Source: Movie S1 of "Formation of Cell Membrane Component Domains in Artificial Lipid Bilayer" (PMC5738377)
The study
The authors add proteoliposomes (PLs, vesicles of crude membrane fraction from cultured cells) to an artificial supported lipid bilayer on mica, and use fluorescence and atomic force microscopy to study how the PLs fuse with it and where their components go.

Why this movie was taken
It is the live record of PLs from Chinese hamster ovary (CHO) cells meeting the bilayer; there are no living cells in view. The bilayer is egg phosphatidylcholine, egg phosphatidylethanolamine and cholesterol with a trace of the fluorescent lipid BODIPY-PC. Brightness reports this dye-labelled lipid; the PLs are unstained. Sparse bright spots seen in the bilayer before PLs were added were read as unruptured vesicles. PLs (diluted 40 times, about 0.038 mg/mL protein) were added at 25 °C and the sample was warmed to 37 °C. Single grayscale epifluorescence view, 140.8 × 105.6 µm (0.22 µm per pixel). The printed clock counts seconds from reaching 37 °C, 0 to 2415 s; 41 frames, about 60 s apart on average.

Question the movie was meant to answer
Does the labelled bilayer change after CHO PLs are added and the sample is at 37 °C, and if so where, how and at what rate?

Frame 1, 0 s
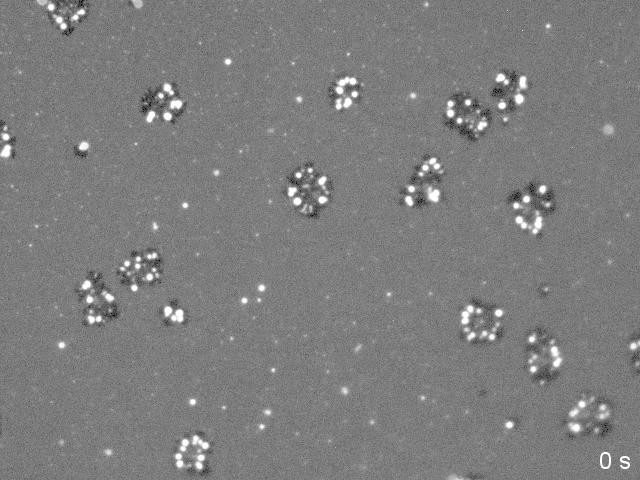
The system is a lipid bilayer resting on mica: phosphatidylcholine, phosphatidylethanolamine and cholesterol, with a trace of BODIPY-PC that diffuses among them and reports where this original membrane lies. In such bilayers, lateral diffusion normally evens out the dye within seconds to minutes, so lasting contrast needs a barrier, a different membrane phase or extra membrane out of plane. The experiment asks whether unstained CHO proteoliposomes, carrying cell lipids and membrane proteins, join this sheet. In work on this ternary bilayer, its microdomains were reported to promote proteoliposome fusion and to be rich in polyunsaturated lipids; ordered-like domains in a related bilayer were below 1 µm (PMC10673230), so fusion sites may be too small to see here.

The bilayer has already been remodelled locally by 0 s. Most of it remains evenly labelled and apparently continuous, but more than a dozen separate patches, mostly about 6–11 µm across, combine dye-poor membrane or gaps with intensely bright puncta, often arranged in a ring. The response therefore probably began after addition at 25 °C or during warming, although no earlier frame shows this. The dark areas could be unlabelled proteoliposome membrane, domains that exclude BODIPY-PC, or holes; the puncta could be labelled bilayer gathered into buds, vesicles or stacked membrane. Brightness alone cannot separate these. The isolated spots scattered between patches fit the unruptured vesicles seen before addition.

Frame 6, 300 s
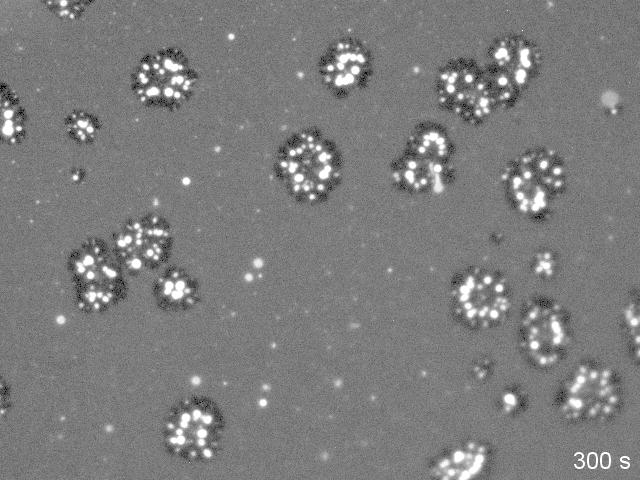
The bilayer is being converted outward from every existing patch. Several well-separated patches widen from about 8–11 to 13–16 µm, so their edges advance roughly 0.5 µm per minute, fairly steadily. Small and large patches advance similarly, which suggests a process limited at the boundary, perhaps proteoliposomes joining preferentially there. A neighbouring pair of patches now abuts.

Several young sites reveal an order: small dye-poor spots acquire bright puncta over this interval, while fresh dye-poor spots appear in intact bilayer. Two other young sites already had a large punctum beside a dark crescent at 0 s, so their order is unknown. Expanding patches keep a dye-poor rim outside their brighter puncta. Probably unlabelled proteoliposome lipid enters or displaces the sheet first, and crowded, labelled membrane then buckles into buds or vesicles; holes remain possible.

Labelled membrane also accumulates outside the patches. Several bright isolated vesicles widen from about 1.2–1.4 to 1.7–2.1 µm and gain total brightness, while many others barely change. Since the proteoliposomes are unstained, the growing vesicles are probably taking surplus labelled membrane from the sheet. A large pale body likewise widens from about 2.8 to 4 µm before a dye-poor spot with a bright punctum appears at its margin at 240–300 s. The tongue lengthening from one double patch could be a similar lobe or tubule.

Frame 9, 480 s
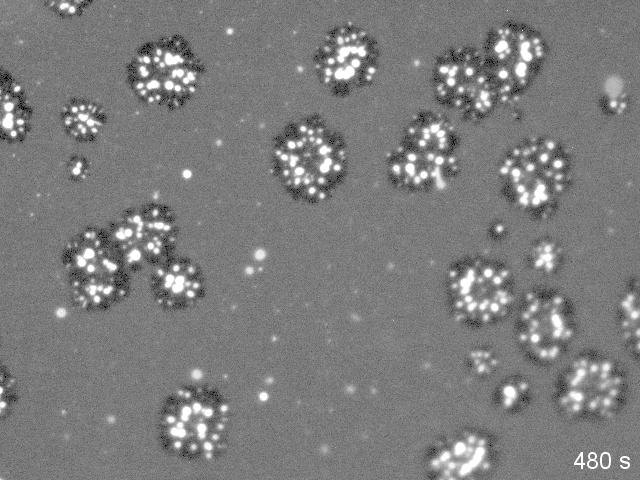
Each patch keeps growing at its margin, with new material laid down at the front rather than the interior spreading. Well-separated patches widen by roughly 2–3 µm in three minutes, so edges advance about 0.35–0.5 µm per minute, similar to or slightly slower than before. Small patches keep pace with large ones, which still suits boundary-limited growth.

Within patches, the larger puncta largely hold their relative positions while small new ones appear in the outer dye-poor zone. Labelled membrane is therefore probably gathered into buds or vesicles just behind the front and left anchored there. A young dye-poor spot gains a bright punctum by 360 s, which brightens afterwards, again placing dye depletion first. Another dye-poor spot appears beside the abutting pair, so nucleation continues, though rarely.

The isolated vesicles behave in two ways. Several of the brightest keep growing, to about 2.0–2.4 µm, while most others barely change. The growers may be joined to the sheet and so able to accept its surplus membrane. The large pale body swells further to about 4.6 µm and tapers into a neck toward the new patch, whose puncta multiply at its base. The bright tongue has stopped lengthening and is slightly shorter, arguing against steady tubule extension.

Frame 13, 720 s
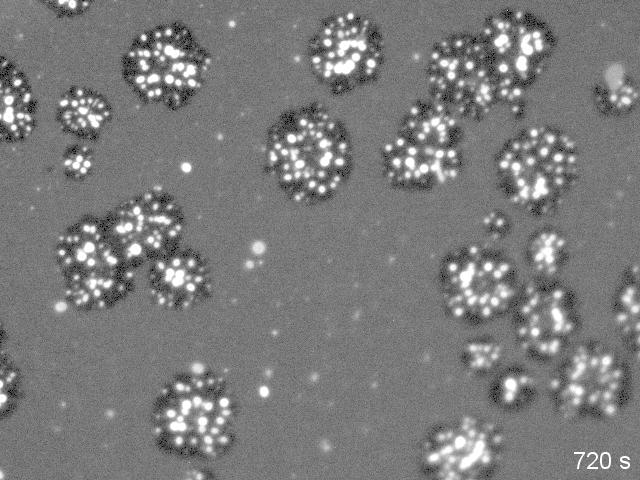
The converted patches keep advancing into the labelled bilayer at about 0.2–0.4 µm per minute per edge, somewhat slower than before, with large and small patches again growing similarly. The clearest young site, one bright punctum in a dye-poor halo, gains neighbouring puncta between about 600 and 720 s while the first stays put. This supports repeated local packing of labelled membrane near the front, probably as buds or vesicles, rather than outward dispersal of one initial aggregate.

Growing patches now meet their neighbours, narrowing or closing several strips of intact bilayer. Joined patches keep their lobed outlines and interior puncta over these minutes. Freely fluid domains under line tension would tend to round up, so the converted membrane is probably anchored to the mica, protein-crowded or otherwise slow to rearrange.

The bright tongue persists but is slimmer as puncta form beside it. The large pale body keeps roughly its width and brightness but moves outward by more than 1 µm as the patch at its base grows, and its neck stretches back to a punctum that stays put. An anchored base with a mobile head would explain this, so its labelled membrane is probably being carried ahead of the front rather than consumed.

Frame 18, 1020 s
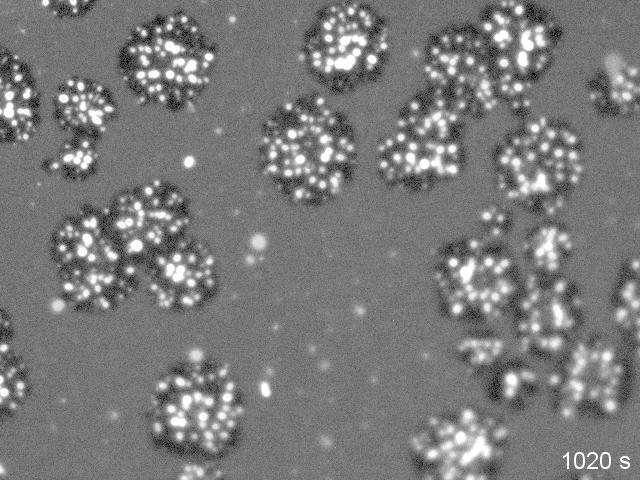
The patches keep converting the bilayer at their margins, now more slowly: well-separated ones widen by about 1.5–3 µm in five minutes, or roughly 0.15–0.3 µm per minute per edge. The slowdown could reflect depletion of nearby proteoliposomes or crowding in the sheet. I see no clear new patch founded in open bilayer, so expansion and merging now dominate over nucleation.

The two small left-hand patches join as the strip between them becomes dye-poor. A dye-poor spot beside the lower one, faint at first, gains a punctum by about 900 s and is absorbed, again placing dye depletion first. Older interior puncta keep their arrangement, still favouring anchored membrane.

The bright tongue is no longer distinct, and puncta occupy its place, so it may have broken up into buds or vesicles. The large pale body keeps its size, about 4.5 µm, and most of its brightness while it moves another micrometre or so outward and its neck lengthens, so its labelled membrane is not visibly lost. Some isolated vesicles still enlarge, and one is no longer round: it stretches from about 2.5 to 3.6 µm, as though further membrane were extending it into a short rod.

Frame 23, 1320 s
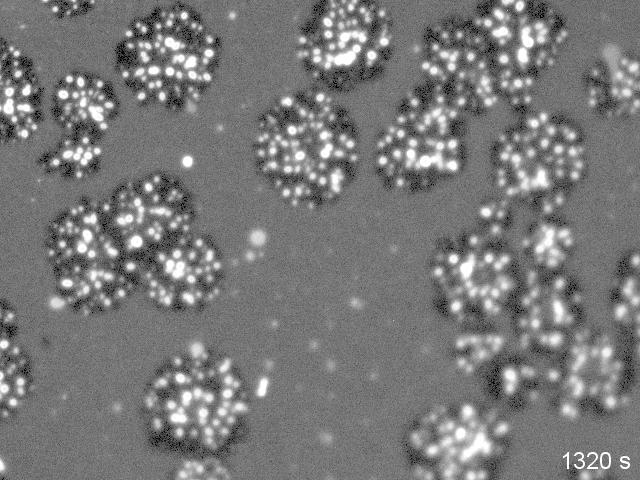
The patches keep converting labelled bilayer at their margins, but the slowing is now convincing. Well-separated patches widen by only about 1–2 µm in five minutes, or roughly 0.1–0.2 µm per minute per edge, about a third of the first rate. Small and large patches have both slowed, which suggests a shared cause, probably fewer proteoliposomes able to join or lateral crowding in the confined sheet, rather than patch size.

Fine puncta still appear in the outer dye-poor zone while large interior ones hold their arrangement, so labelled membrane is still being packed locally. Intact strips narrow between neighbours, notably between the two upper-central patches. A faint dye-poor spot without a punctum emerges near the left-edge patches, so nucleation has probably not ended.

Surplus labelled membrane also seems to leave the plane at a margin: a pale lobe at the edge of one large round patch grows to about 2.6 µm and projects toward intact bilayer. The bright rod lengthens from about 3.6 to 4.5 µm at nearly constant width and repeatedly changes orientation while staying in place, as a growing vesicle or tubule tethered at one point would; it founds no patch.

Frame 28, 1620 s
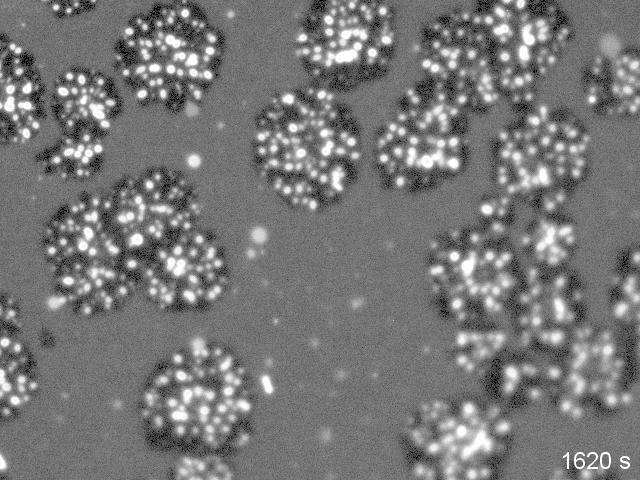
The patches are still converting labelled bilayer at their margins, but the slowdown continues: well-separated ones widen by only about 1–1.5 µm in five minutes, roughly 0.1–0.15 µm per minute per edge. Small and large patches again slow together, which suits a shared limit such as depletion of fusion-competent proteoliposomes or crowding in the confined sheet; the intact bilayer between them is still plentiful.

Nucleation has not ended. The faint dye-poor spot near the left-edge patches darkens and spreads to about 3 µm without a clear bright punctum, the plainest case yet of dye depletion preceding labelled-membrane packing. Established puncta keep their arrangement, so packed membrane remains anchored.

The bright isolated vesicle above the three-lobed patch, which has been enlarging since the start, shifts slightly and becomes broader and paler by 1380 s, then stays so. Its total brightness hardly changes at this step, so it probably changed shape or height rather than gaining lipid, and it seeds no patch. The pale lobe at the margin of the large round patch widens past 3 µm, and the large pale body, nearly 5 µm across, keeps moving outward with the front. Both fit labelled membrane being gathered into attached bodies at advancing margins.

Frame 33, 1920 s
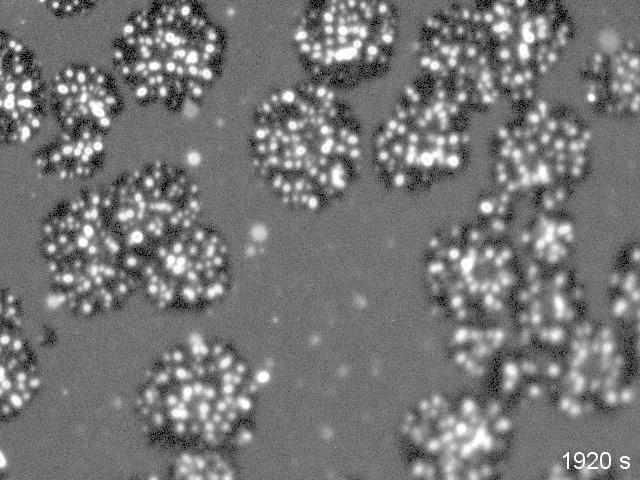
The patches are still converting labelled bilayer, but the reaction is approaching a standstill: well-separated patches widen by only about 1 µm in five minutes, or roughly 0.1 µm per minute per edge, about a fifth of the first rate. Plenty of intact labelled bilayer remains, so the sheet has not run out of area to convert. Depletion of fusion-competent proteoliposomes, or lateral crowding that resists further insertion, remains the likelier limit. Large puncta hold their positions, so the packed membrane is still anchored.

The young dye-poor spot near the left-edge patches hardly grows and still has no clear punctum, while the neighbouring patch margin has almost reached it. Dye loss can therefore persist for minutes without visible packing, perhaps because too little membrane has accumulated there to buckle.

The tethered rod keeps reorienting until 1800 s, then appears as a compact round spot at the margin of the advancing patch by 1860 s. It may have rounded up on contact or simply tipped end-on; these images cannot separate the two.

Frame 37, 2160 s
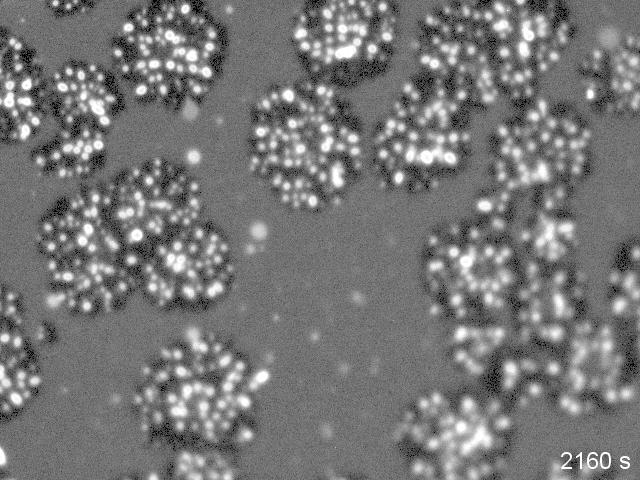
The patches are still converting labelled bilayer, but only just: most well-separated ones widen by roughly 0.3–0.8 µm in four minutes, or a little under 0.1 µm per minute per edge. That is close to the last rate, so the reaction is probably creeping on rather than stopped, although such small advances are near the edge uncertainty. Large puncta keep their arrangement, so packed labelled membrane remains anchored, and wide stretches of intact bilayer stay evenly labelled.

The young dye-poor spot beside the left-edge patches now appears to hold a faint punctum on one side, with a dark rim around the rest. Packing of labelled membrane therefore probably followed dye depletion here too, after a lag of several minutes. This fits the idea that membrane must accumulate before it buckles, although brightness cannot show buckling itself.

The tethered rod switches between shapes: elongated at 1980 s, compact at 2040 s and elongated again from 2100 s, now more than 5 µm long in these blurred views. Reversible switching argues against rounding-up on contact with the patch; it more probably tips end-on and back while held at the margin.

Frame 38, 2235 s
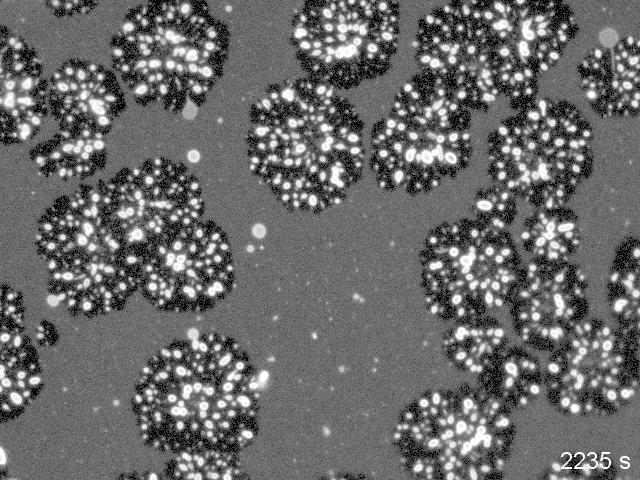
The sheet did not visibly transform in these 75 s. Focus has returned, so the apparent widening of patches by about 1 µm cannot be read as a burst of growth.

The sharper view shows how the system is partitioned. Labelled bilayer stays even right up to abrupt patch boundaries, so BODIPY-PC is not mixing freely into the converted areas, which are probably a dye-excluding membrane or gaps. This dye-poor material runs between puncta across whole patches, with labelled lipid concentrated in many separate round or short rod-like bodies, several with bright outlines and paler centres, as expected for buds, vesicles or short tubules. Averaged over whole patches, brightness is within about a tenth of the intact bilayer's, so the label has apparently been gathered rather than lost, though clipped bright and dark values make this approximate.

The pale bodies at margins are attached structures. The large one, about 4.5 µm across, sits ahead of its patch on a thin thread roughly 7–8 µm long that ends at an anchored punctum, as a membrane tubule would; the lobe on the large round patch is a teardrop with a pointed neck. Thin strips of intact bilayer still separate several close neighbours. The young spot near the left-edge patches holds several small puncta, strengthening the case that packing followed dye depletion there.

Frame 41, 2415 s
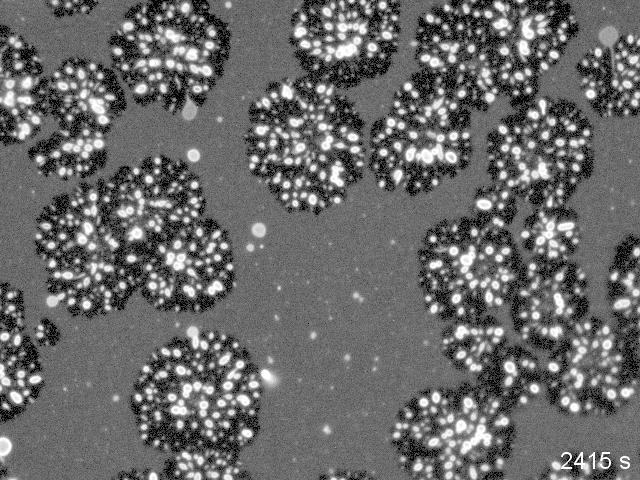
The patches are still converting labelled bilayer when the record ends, but barely. With both ends now in focus, most well-separated patches widen by only about 0.2–0.7 µm in three minutes, or roughly 0.03–0.12 µm per minute per edge, the young left-hand patch included. The slow creep was therefore probably real, at around a seventh of the first rate. More than a third of the field is still evenly labelled bilayer, so lack of substrate did not slow it; proteoliposome depletion or crowding of the sheet is still a guess.

Labelled puncta keep their arrangement, and several larger ones keep bright outlines with paler centres, which suggests hollow buds or vesicles rather than solid aggregates. The large pale body on its thread and the teardrop at the round patch's margin hold their shape and size, so these membrane reservoirs are now stable. The tethered rod appears compact at 2355 s, then elongated in a new direction with one end blurred, supporting tipping up into solution while anchored at the patch margin.

Overall, the bilayer is remodelled from local sites outward. Dye-poor membrane or gaps form first where the order can be seen, and labelled lipid packs behind; some also collects in vesicles and attached bodies outside the patches. The dark areas' composition remains unresolved.

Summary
A bilayer on mica, traced by BODIPY-PC, is remodelled from local sites after CHO proteoliposomes are added. At 0 s more than a dozen dye-poor patches with bright puncta already exist, so the onset precedes the record. Each patch converts labelled bilayer at its margin. Where the order can be seen, dye-poor membrane or gaps appear first, then labelled lipid collects behind the front, probably as buds, vesicles or short tubules. Edges advance roughly 0.5 µm per minute at first, 0.2–0.4 by 720 s, 0.1–0.2 by 1320 s and below about 0.1 at the end. The central patch widens from about 11 to 28 µm, and the converted area grows from about a tenth to about 60% of the field. New sites appear mainly early, with one faint latecomer before 1320 s. Neighbouring patches meet from about 300 s but keep lobed outlines, and large puncta hold their arrangement, so the packed membrane is probably anchored. Several isolated vesicles outside the patches also grow. Intact bilayer stays evenly labelled over more than a third of the field at 2415 s, so the reaction slows without exhausting it.

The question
Yes, the labelled bilayer changes, locally rather than uniformly. Scattered sites become dye-poor patches carrying bright puncta and expand at their edges, slowing to around a seventh of the first rate. The movie answers where and how fast clearly: compare 0, 720, 1320 and 2415 s. Out-of-focus edges, as at 2160 s, make later rates approximate. It answers how only partly. Patch-averaged brightness stays within about a tenth of the intact bilayer's, so label is mostly gathered rather than lost, but clipped brightness limits this. Unstained proteoliposomes cannot be seen joining, and brightness cannot distinguish inserted cell membrane from dye-excluding domains or holes, or prove that puncta are buds. The movie has no pre-addition frames and no proteoliposome-free run. The paper's supplement does list one, a still-image comparison at 25 and 37 °C captioned as showing no temperature dependence, which argues against warming alone.

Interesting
Dye loss often precedes packing. Faint dye-poor spots at 0 s are patches with puncta by 720 s, and a spot faint at 1320 s gains puncta by 2160–2235 s. Two other young sites already had both at 0 s. Membrane may have to accumulate before it buckles. I am fairly confident of the order at the sites caught early, not of the cause. Differently labelled proteoliposomes, with time-resolved AFM at one young spot, would test it.

Labelled membrane also gathers outside the patches. Several isolated vesicles grow from about 1.2–1.4 to 2.5–3.7 µm and brighten overall, while many others hardly change; one becomes a long tethered rod. A pale body swells, then moves outward ahead of its patch, and at 2235 s is joined by a thin thread to an anchored punctum. Since added proteoliposomes are unstained, these bodies probably take surplus membrane from the sheet, although relief of dye self-quenching could add brightness. The growth is well supported, the source less so. Bleaching a growing vesicle would show whether it exchanges lipid with the bilayer.

Small and large patches slow together while intact bilayer remains. This suggests a shared limit, such as proteoliposome depletion or lateral crowding. The slowing is well supported; the cause is a guess. Adding fresh proteoliposomes late should restart growth if depletion limits it; rinsing them away early would test whether growth needs continued supply.

